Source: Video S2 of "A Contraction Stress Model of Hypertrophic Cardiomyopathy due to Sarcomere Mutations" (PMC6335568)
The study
The authors use CRISPR to put HCM mutations in two thick-filament sarcomere genes, MYH7 and MYBPC3, into one control human iPSC line (PGP1). They derive cardiomyocytes, mix them with about 7% human cardiac fibroblasts in a collagen/fibrinogen matrix, and form 3D cardiac microtissues on devices with flexible PDMS cantilevers, whose displacement is used to calculate force.

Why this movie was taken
It shows one microtissue carrying the heterozygous missense mutation MYBPC3-R502W, electrically paced at 1 Hz, as a companion to the control tissue. Microtissue function was generally measured on day 7. Single greyscale transmitted-light-type view, no colour marker. Force recordings in the study were made at 25 Hz; the frame interval of this movie is not stated. Scale bar 250 µm.

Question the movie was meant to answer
How does a microtissue with this mutation move under 1 Hz pacing, for comparison with an isogenic control?

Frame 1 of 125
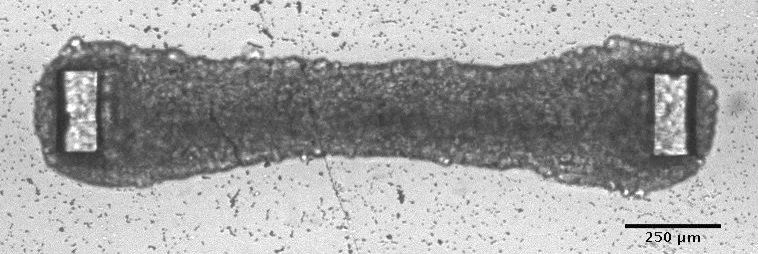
This microtissue is a miniature strip of human heart muscle. iPSC-derived cardiomyocytes and about 7% cardiac fibroblasts have pulled a collagen/fibrinogen gel into a dense band about 1.8 mm long, anchored around two flexible cantilevers, the bright rectangles near its ends. The tissue narrows from broad caps wrapped around the cantilevers to a waist roughly 250 µm wide, the shape expected when cells compact a gel between two fixed points. The dark, opaque body fits dense cell packing, although individual cells and sarcomeres are not resolved.

In cardiomyocytes generally, each pacing pulse triggers an action potential, calcium enters and releases more from the sarcoplasmic reticulum, and calcium binding to troponin lets myosin pull on actin. Calcium reuptake then permits relaxation. Cardiac myosin-binding protein C, encoded by MYBPC3, restrains myosin heads and tunes their recruitment. R502W, the mutation this tissue should carry by file order, swaps one residue and might loosen that control. Pacing at 1 Hz fixes the beat rate, so cantilever displacement can report twitch size and timing.

Here the tissue is intact and attached at both ends, so shortening should draw the cantilevers together. One frame cannot show whether the tissue is contracted or at rest, or separate resting tension from active force.

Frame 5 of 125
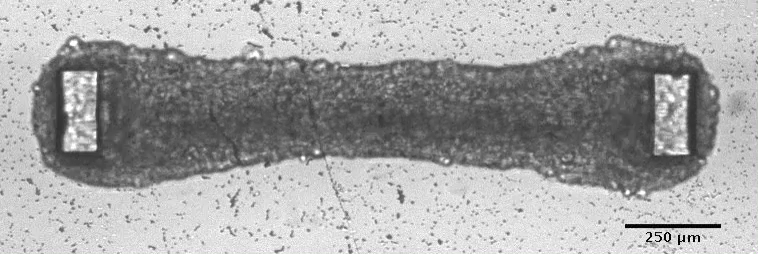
The microtissue ends a contraction and begins to relax. It barely moves for the first frame or two, then its two caps move apart at about 3 µm per frame, lengthening the tissue by roughly 9 µm, about 0.5% of its length. The debris outside stays put, so this is not drift of the whole view. The movie therefore opens with the tissue still held short by active force, at the end of a twitch. The outer edge of one cantilever's bright face shifts outward with its cap while the inner edge barely moves, perhaps because the bent post is straightening and its face tilts back into view.

Underneath, calcium is probably being pumped back into the sarcoplasmic reticulum and extruded from the cells, so thin filaments switch off and myosin heads detach, while the elastic posts pull the tissue back out. The slow start followed by faster lengthening fits heads letting go until post recoil wins, but it cannot show whether R502W slows relaxation without the control tissue and a known frame interval.

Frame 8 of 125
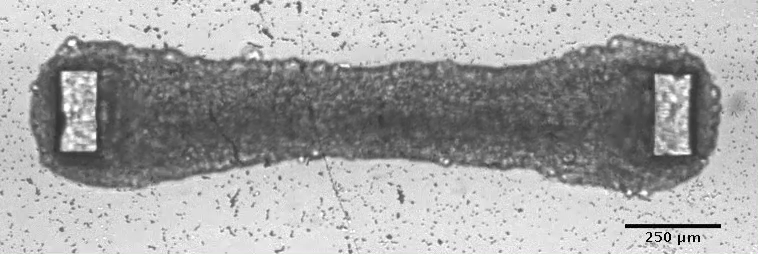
The microtissue keeps relaxing at a nearly steady pace. Both caps move outward, adding about 7 µm of length in three frames, just over 2 µm per frame, much the same average rate as over the previous four frames, with only slight slowing in the last step. The inner edge of the close-up cantilever's bright face stays put while its outer edge keeps moving with the cap, which supports the idea that a bent post is straightening. The middle of the tissue also slides sideways by nearly 4 µm while the caps keep their line, so the strip probably bows slightly as its tension falls.

At this stage post recoil probably still outpulls a shrinking number of attached myosin heads as calcium falls. Viscous drag from the compacted matrix and cells would limit the speed too, so the rate alone does not reveal how many cross-bridges remain or any effect of R502W. No new contraction has begun, and the tissue has not stopped lengthening. Any steady tension from cardiomyocytes and fibroblasts would persist between beats and cannot be read from this movement.

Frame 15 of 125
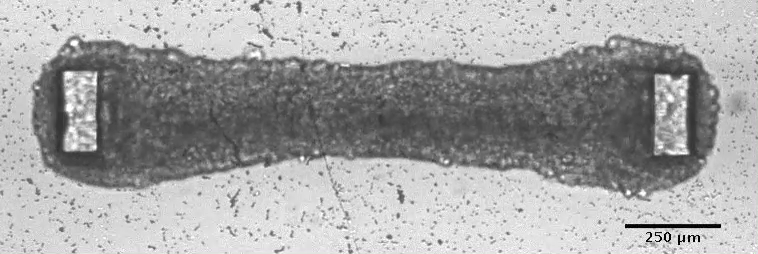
The microtissue finishes relaxing and goes almost directly into a new twitch. It lengthens by another 4 µm, ever more slowly, to its longest at frame 11, with no flat rest. From frame 12 the caps draw inward together, shortening the tissue by about 14 µm in four frames, at up to 5 µm per frame, faster than it lengthened. The outer edge of the close-up cantilever's face moves in with the cap while its inner edge stays put, the reverse of the relaxation pattern, which supports the idea that the post is bending. The middle of the tissue shifts back sideways by about 4 µm, as if tension were pulling a slightly bowed strip straighter; stronger pull along one flank could do the same.

Underneath, a pacing pulse has probably just excited the cardiomyocytes. Rising calcium would free actin sites, and the myosin heads that attach would load the posts. Both ends would move together even if only part of the strip contracted, because one tension acts on both posts, so their agreement alone does not prove uniform activation. The pulse itself is not visible, so a spontaneous beat remains possible. Peak shortening may still be ahead, so twitch size and any R502W effect cannot yet be judged.

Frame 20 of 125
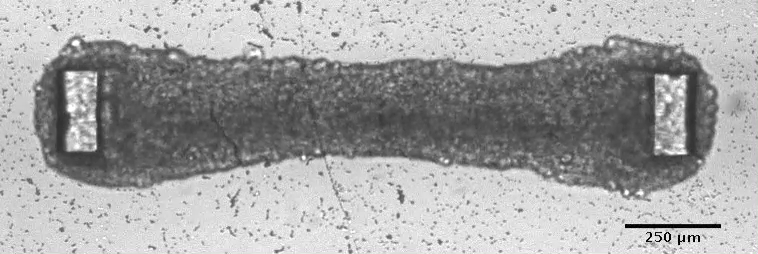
The microtissue is still contracting, but its shortening slows as the twitch probably nears its peak. Both caps keep edging inward, and the tissue loses roughly another 6 µm over five frames, in steps that shrink from almost 3 µm to a fraction of a micrometre, after about 14 µm in the first four frames of the upstroke. The outer edge of the close-up cantilever's face continues inward with its cap, so the post is still being bent, and the middle of the strip keeps shifting sideways by about 3 µm more. Neither end has turned back, so relaxation has not visibly begun.

The slowing fits muscle working against a spring: each micrometre of shortening bends the posts further and raises the load, and loaded myosin shortens more slowly. Calcium may also be at or past its peak while attached heads still hold force, since force usually lags calcium in heart muscle. Cantilever position cannot separate rising load from declining activation. R502W might alter how many heads are recruited, but that needs the control tissue's twitch for comparison.

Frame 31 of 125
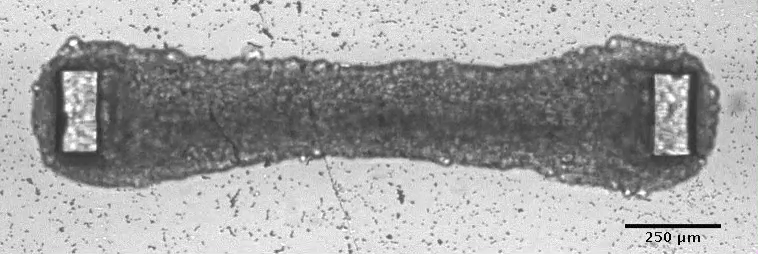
The microtissue passes through a broad, rounded peak and begins to relax. The caps settle at their closest around frames 21 to 23, stay within about 1 µm of that through frame 26, then ease outward by 2-3 µm up to frame 29. Lengthening then speeds up, and by frame 31 the tissue is roughly 10 µm longer than at its peak as the bent posts straighten.

Near the peak, myosin's pull probably just balances the posts' elastic recoil, with attached heads holding force after calcium has begun to fall. As heads detach, recoil gains slowly at first, then faster, so relaxation starts gradually rather than as a sudden release. In isolated cardiac myofibrils force likewise falls slowly before it falls fast (PMC7932984), although there calcium is removed in one step. Staggered relaxation among the cells could also round the peak. A long peak might suggest prolonged cross-bridge activity with R502W, but without the control and frame interval that remains a guess.

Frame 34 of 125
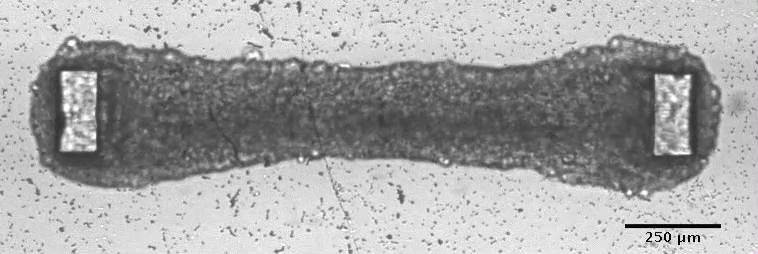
The microtissue keeps relaxing, and its posts continue to spring back. Both caps move outward over these three frames, adding roughly 7 µm of length to the previous 10 µm, so the tissue has probably regained most of what it lost in the twitch. The inner edge of the close-up cantilever's face stays fixed while its outer edge follows the cap in small steps, as expected of a straightening post.

Underneath, calcium removal and cross-bridge detachment probably proceed together, with the posts' recoil speeding lengthening while any still-attached heads and matrix viscosity resist it. The two ends move by similar amounts, as they must when one tension loads two similar posts. Inside the tissue the lengthening is uneven: the narrower middle takes up nearly all of it, while the broad ends ride outward with their posts almost as blocks. Tissue at the wide ends is probably under less stress per area, less aligned or simply held by the post.

If this movie was taken at 25 Hz like the force recordings, 1 Hz pacing should start the next upstroke near frame 37, leaving little rest. Whether R502W slows this return still needs the control.

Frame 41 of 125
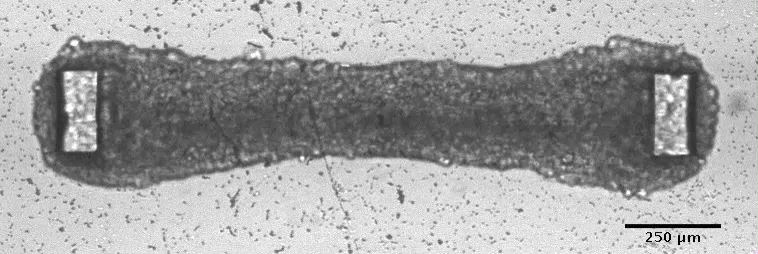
The microtissue finishes relaxing and starts its next twitch without a visible rest. From frame 34 to 37 it still lengthens by about 3 µm, ever more slowly, and reaches its longest at frame 37. By frame 38 both ends have turned inward, and by frame 41 the tissue has shortened by roughly 14 µm. The middle of the strip shifts sideways again as tension returns.

This upstroke starts 26 frames after the last one, within a frame of the prediction. That fits 1 Hz pacing filmed near 25 Hz, and makes a spontaneous beat less likely, although one interval cannot prove capture. On that timescale the previous twitch stayed close to its peak for about 0.4 s, then took another 0.4 s to lengthen, and spent about two thirds of the cycle more than half shortened.

Calcium has probably fallen enough for most myosin heads to detach before a new release recruits them. Some may remain attached, because the tissue was still creeping longer when the next beat began, but whether R502W prolongs this needs the control.

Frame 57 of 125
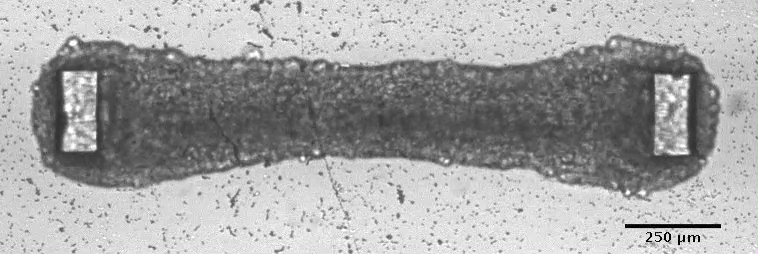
The microtissue completes this twitch, passes through a rounded peak, then relaxes, closely repeating the previous beat. The caps creep inward another 5 µm by about frame 45, stay within about 1 µm through frame 52, and ease outward by 2-3 µm by frame 54. Lengthening then quickens, reaching roughly 10 µm by frame 57. Both cantilever faces widen at their outer edges, so the posts are straightening together, and the middle of the strip drifts back sideways with the falling tension.

This relaxation reaches the same point about 26 frames after the previous one, matching the spacing of the upstrokes. This strengthens the case for regular pacing at an assumed 25 Hz and suggests similar activation and relaxation timing from beat to beat. Calcium cycling and myosin recruitment are therefore probably reproducible, with attached heads balancing post recoil until too few remain.

The repeated broad peak, with the same slow beginning to relaxation, makes it unlikely to be a one-off. Whether R502W prolongs it remains unknown without the control.

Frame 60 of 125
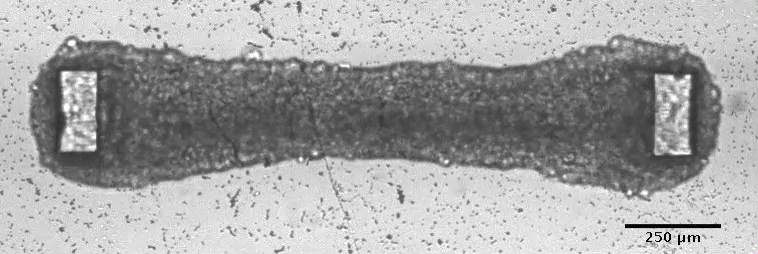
The microtissue keeps relaxing as its posts spring back, and the movement slows toward the end of the interval. The caps move outward, adding roughly 7 µm of length to the 10 µm already regained. At the close-up end most of that comes in the first two steps, with less than 1 µm in the last. The outer edge of the cantilever's face follows it while the inner edge stays fixed.

This closely matches the same stage one beat earlier (frames 31 to 34) in size and timing, so the return, as well as the upstroke and release, seems to repeat. Probably calcium removal and cross-bridge detachment follow a similar course in each beat, and lengthening slows as the straightening posts pull less against the viscous tissue. At the spacing seen so far, the next upstroke should begin near frame 64, again leaving little rest. A repeatable return does not show whether R502W slows it.

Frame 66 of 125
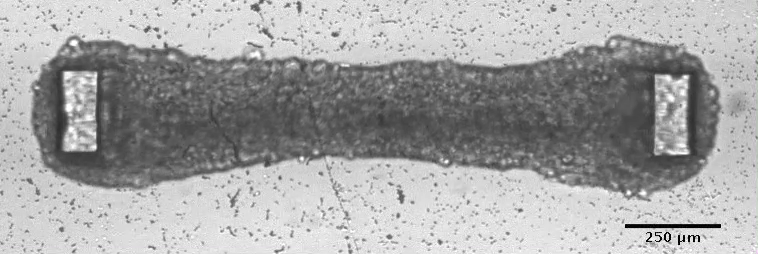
The microtissue finishes relaxing, pauses near full length for only about three frames, then starts another twitch. The caps barely creep outward through frame 63. The close-up cap starts inward by frame 64 and clearly by frames 65 and 66. By then both ends have moved in, shortening the tissue by roughly 10 µm. The outer edge of the close-up cantilever's face moves in while its inner edge stays put, so the post is being loaded again.

This third upstroke comes within about a frame of the predicted time. Two similar intervals now fit regular 1:1 capture at 1 Hz if filming was at 25 Hz, although steady spontaneous beating is not strictly excluded.

The cells have probably recovered excitability and reloaded enough sarcoplasmic reticulum calcium to recruit myosin again. Lengthening nearly stops before this upstroke, so relaxation is probably close to complete at this rate, but slow residual tension would be hard to see. Any R502W effect still needs the control.

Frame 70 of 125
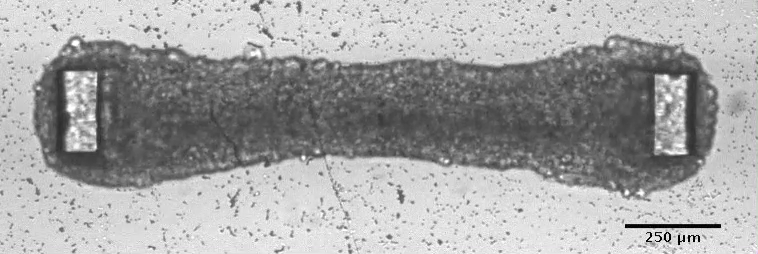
The microtissue is still contracting, and its third twitch slows toward its probable peak. Both caps draw inward by a few micrometres each, shortening the tissue by roughly 7-9 µm over four frames, after about 11 µm in the first three frames of this upstroke. The outer edges of both cantilever faces move in while their inner edges stay fixed, so the posts are still being bent, and neither end has turned back.

This matches the late upstroke of the first full twitch (frames 15 to 20), so shortening repeats in course as well as timing. Newly attached myosin heads are probably still adding force, but every further micrometre of post bending adds to the load they must hold. Such similar beats suggest that calcium release and myosin recruitment recover well between pulses, with no visible weakening or alternation so far. If the pattern holds, the peak should be close. Whether R502W alters the rate or extent of shortening still needs the control.

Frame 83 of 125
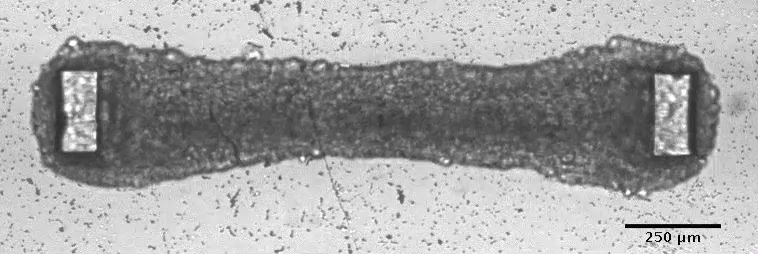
The microtissue reaches its third peak, holds near it, then begins to relax. Its caps and posts stay within about 2 µm from frame 70 through frame 79, closest around frames 73 to 76, so the peak had essentially arrived by the last note. The outer edge of the close-up post's face begins to shift outward by frames 80 and 81. By frame 83 both caps have moved apart, making the tissue roughly 13 µm longer than at its peak.

Relaxation again comes about 26 frames after the last, so the broad peak and its end now repeat over three beats. The slow first movement before the larger one also repeats, so relaxation probably starts gradually rather than as an instant release. In isolated cardiac myofibrils, force first falls slowly as cross-bridges detach, then faster as a few sarcomeres give way (PMC7932984); something similar may happen here as calcium falls and the posts recoil. Without the control, the length of the peak cannot be attributed to R502W.

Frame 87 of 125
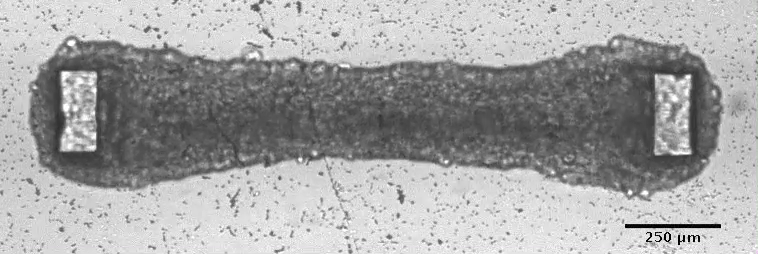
The microtissue nears the end of its third relaxation, lengthening quickly at first and then almost stopping. Both caps move outward by a few micrometres, adding about 6-8 µm to the 13 µm already regained. At the close-up end most of this comes by frame 85, with only slight creep afterwards. The outer edge of that post's face follows the cap while its inner edge stays fixed, so the post is still straightening.

Three returns now share this course and approximate size, with no visible alternation between strong and weak beats. The cardiomyocytes are therefore probably clearing calcium and releasing myosin heads to a similar degree each time. The late slowing fits weakening post recoil against viscous tissue, possibly with a few heads still attached.

No new shortening is visible by frame 87, and the established spacing puts the next upstroke near frame 90. Relaxation thus nearly finishes only two or three frames before the expected pulse, a narrow margin in which slower calcium removal or detachment would show up as incomplete lengthening. Whether R502W narrows that margin still needs the control.

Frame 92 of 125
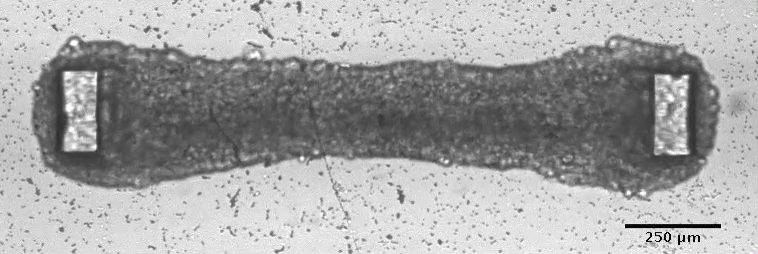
The microtissue pauses near full length for about two frames, then begins its fourth visible twitch. The cap and post in the close-up barely move through frame 89, start inward around frame 90, and move in more clearly by frames 91 and 92. By then both ends have come in, shortening the tissue by roughly 11 µm and loading both posts.

This onset is within a frame or two of the predicted time. Three similar intervals now support 1:1 capture at 1 Hz, if filming was at 25 Hz, though perfectly regular spontaneous beating is still not excluded.

Shortening reaches nearly its full speed, 3-4 µm per frame, as soon as it begins, so force probably builds across much of the tissue within a frame or so. Rising calcium frees actin sites, and in heart muscle attached myosin heads help switch on neighbouring stretches of thin filament, but that cooperative build-up, or a small delay in excitation between cells, would be too brief to follow at this frame spacing. The start from near full length, with a similar early shortening, gives no sign of incomplete relaxation building up between beats.

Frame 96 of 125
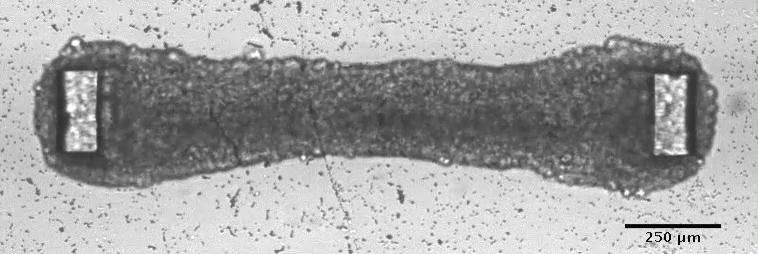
The microtissue is completing the upstroke of its fourth twitch, and its shortening slows as the load grows. The caps creep inward, taking roughly another 6-8 µm off its length over four frames after about 11 µm in the first three. The outer edges of both post faces follow while the inner edges stay fixed, and neither end has turned back.

The whole twitch now amounts to roughly 20 µm, only about 1% of the tissue's length, but it is not shared evenly. The broad ends near the posts shorten by well under 1%, most of the middle by about 1.5%, and the stretch between the waist and the far end by about 2.5%, where the tissue also thickens slightly. The middle swings sideways by about 7 µm at the same time. Sarcomeres in the active middle therefore probably shorten more than the overall figure suggests, perhaps because it is narrower, better aligned or richer in cardiomyocytes.

Because an elastic post bends in proportion to force, similar displacement from beat to beat implies similar developed force, with no visible alternation or fading. Calcium may already be falling while newly attached heads still add force. Whether R502W changes this force still needs the control.

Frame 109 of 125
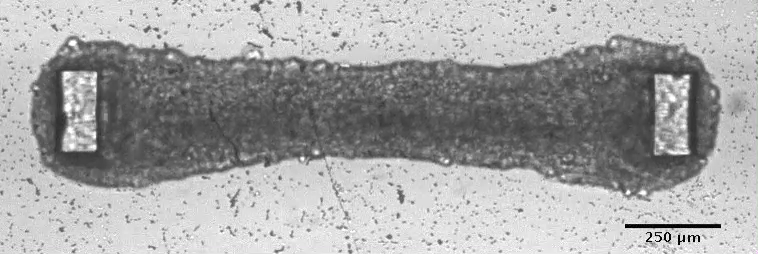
The microtissue holds its fourth peak, then begins to relax on schedule. Both caps and the outer edges of the post faces stay nearly still from frame 96 through 105. The close-up cap and post edge shift slightly outward at 107, and by 109 both ends have moved apart, lengthening the tissue by roughly 10-12 µm as the posts straighten.

The release again falls about 25 frames after the last, with a small first step before a larger one, as in the third beat. That repeat makes a slow start to relaxation more credible, though compression may still hide creep during the hold.

Attached heads probably balance post recoil until falling calcium and detachment let the posts win. In mouse hearts lacking myosin-binding protein C, faster cross-bridge cycling and a shortened systole have been reported, so a long hold is not an obvious result of weakened restraint by R502W. Slow calcium handling in immature iPSC-derived cardiomyocytes could also contribute; only the control can separate these.

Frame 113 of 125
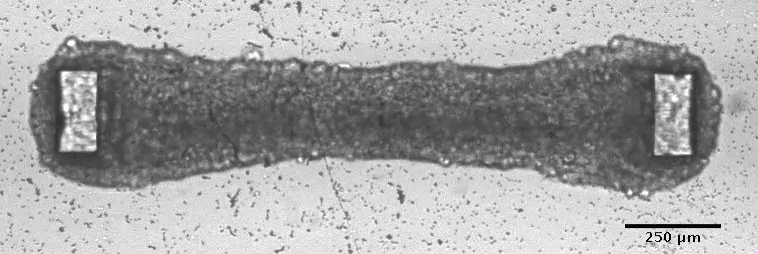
The microtissue completes most of its fourth relaxation and settles near full length. Both caps move outward, adding about 8 µm to the length already regained. At the close-up end most of this movement comes by frame 111, after which the cap almost stops and the outer edge of the post's face only creeps. No new shortening is visible by frame 113, and the established spacing puts the next upstroke near frame 116.

From onset near frame 90 to near-full relaxation around frame 111, the twitch fills roughly 21 of the 26 frames in each cycle. If filming was near 25 Hz, the tissue is at least partly shortened for about 0.8 s of every second, yet its length still recovers before the expected pulse. Calcium reuptake by SERCA, extrusion by sodium-calcium exchange and myosin detachment are therefore probably just fast enough at this rate. Immature calcium handling, a cool recording temperature or R502W could each lengthen the twitch. In human heart muscle with a different MYBPC3 mutation, faster cross-bridge cycling was offset by slower calcium transients (PMC9977265), so the two can pull in opposite directions. Only the control tissue under matched conditions could isolate the mutation's share here.

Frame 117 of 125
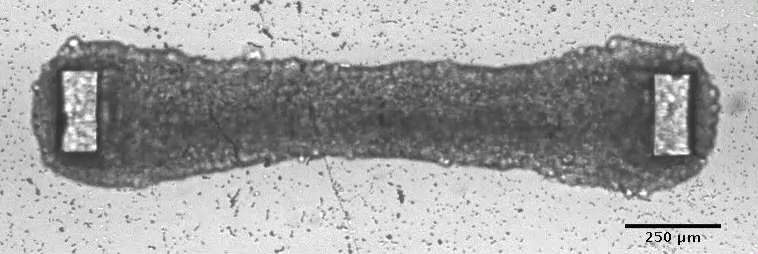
The microtissue reaches full length at frame 114 and begins its fifth visible twitch almost at once. Its ends turn inward slightly by frame 115 and clearly by frame 116. By frame 117 both ends have moved inward by about 5 µm each, shortening the tissue by roughly 10 µm and loading both posts again, while the middle of the strip shifts sideways as in earlier beats.

Four similar intervals of about 26 frames fit 1:1 capture at 1 Hz, if filming was near 25 Hz. The cardiomyocytes have probably recovered excitability, and sarcoplasmic reticulum calcium release is again recruiting myosin heads. The next beat follows the end of lengthening so closely that there is almost no true rest in this cycle. The early shortening matches earlier beats, giving no sign of weakening or missed beats that might suggest poor calcium reloading. Regular rhythm mainly reflects excitation, so it says little about R502W, which acts in the sarcomere.

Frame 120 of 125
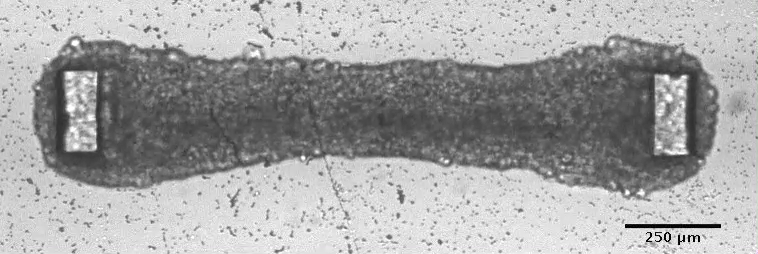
The microtissue is still shortening in its fifth visible twitch, as its cardiomyocytes probably keep adding force against the bending posts. Both caps move inward by roughly 4-5 µm over three frames, bringing the total shortening to nearly 20 µm, close to the earlier full twitches. At the close-up end, the cap and the outer edge of the post's face advance in small steps while the inner edge stays fixed, and neither end has turned back.

Calcium-activated myosin heads are probably still being recruited, with each gain in force partly offset by rising post recoil. The similar upstroke suggests that calcium release and force development remain steady across beats. From other work, R502 lies in the C3 domain of myosin-binding protein C, and its replacement by tryptophan changes surface charge without grossly unfolding the domain. A subtle shift in myosin regulation is therefore plausible, and a coordinated twitch does not rule it out. By the established spacing, the hold should begin soon, but its release would fall after the movie ends.

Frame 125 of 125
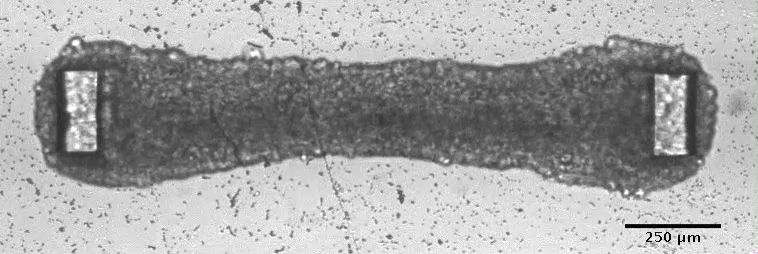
The microtissue reaches the peak of its fifth visible twitch as the movie ends. Both caps and the outer edges of the post faces creep inward by only about 1-2 µm over these five frames, in ever smaller steps, and neither turns back. From onset near frame 115, the main rise takes about six frames, roughly 0.25 s if filming was at 25 Hz, with slight creep after that.

Myosin's pull now probably balances post recoil, with attached heads sustaining force even if calcium has begun to fall.

Across the movie, this tissue twitches about every 26 frames, shortens by about 1% overall and more in its middle, stays near its peak for about ten frames, and returns to near full length without visible fading or alternation. Its activation and relaxation are therefore reproducible, consistent with 1 Hz capture. Absolute force needs the post stiffness, and whether R502W makes the twitch stronger or longer needs the isogenic control, ideally across many tissues.

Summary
This human heart microtissue works as a muscle strip pulling against two springs. In each beat, excitation probably releases calcium, myosin pulls on actin, and the cardiomyocytes shorten the tissue and bend its posts. As calcium falls and cross-bridges detach, post recoil stretches it back.

The movie opens with the tissue still short, just before a relaxation that ends at frame 11. Five upstrokes begin near frames 12, 38, 64, 90 and 115. Most shortening takes about 6 frames, and the total is roughly 20 µm, about 1% of length. The peak is broad and rounded, lasting about 10 frames. Lengthening starts slowly, quickens near frames 30, 56, 81 and 107, and is nearly complete 6-7 frames later. The longest state lasts only one to three frames. The period is 25.7 frames, with no visible fading, alternation or missed beats. Shortening is greatest in the middle, which also swings sideways by about 8 µm each beat, while the broad ends ride with the posts.

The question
The movie shows clearly how this tissue moves: regular twitches with a sustained peak, near-complete relaxation and almost no rest. Frames 22, 48 and 125 show it shortest; frames 11, 37 and 114 longest. The timing fits 1:1 capture at 1 Hz filmed near 25 Hz, but no stimulus mark or frame interval confirms it.

In the companion movie, taken by file order as the isogenic control, the same inner tissue landmarks approach by about 9 µm, against 18 µm here, so this tissue shortens about twice as much. The companion beats every 51.5 frames, rests for about a third of each cycle, and is more than half shortened for 42% of it, against 63% here. If it was filmed twice as fast at the same pacing, the mutant twitch is longer. If both share a frame interval, the companion beats at half the rate and its twitch is the longer one. So size differs in this pair, duration is undecided, and one tissue of each cannot assign either to R502W.

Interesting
First, the long twitch leaves little rest, so relaxation reserve may be small. I am moderately confident; pacing at 1.5-2 Hz should reveal incomplete lengthening or alternating beats, and β-adrenergic stimulation should widen the rest. Calcium and force recorded together, with and without mavacamten, in both genotypes would separate slow calcium removal from slow cross-bridge detachment. In human heart muscle with another MYBPC3 mutation these two changes opposed each other (PMC9977265).

Second, shortening is uneven. The stretch between the waist and the end farther from the close-up shortens by about 2.5%, against 1.5% in the rest of the middle, and lengthens again just under a frame later in every beat. It may be stronger, more compliant or slower to relax. The pattern is clear, the cause unknown; sarcomere and calcium imaging along the strip would tell. The sideways swing, only about 1 µm in the companion, probably reflects a slightly bowed strip or unequal flanks.

Third, each post face's outer edge moves with its cap while its inner edge stays fixed, yet the texture inside the face moves by 16-17 µm, more than the cap's 9-12 µm. This fits a tilting post better than tissue sliding over it, and means the chosen landmark affects the force calculated. Side-view imaging with beads on post and tissue would test this.

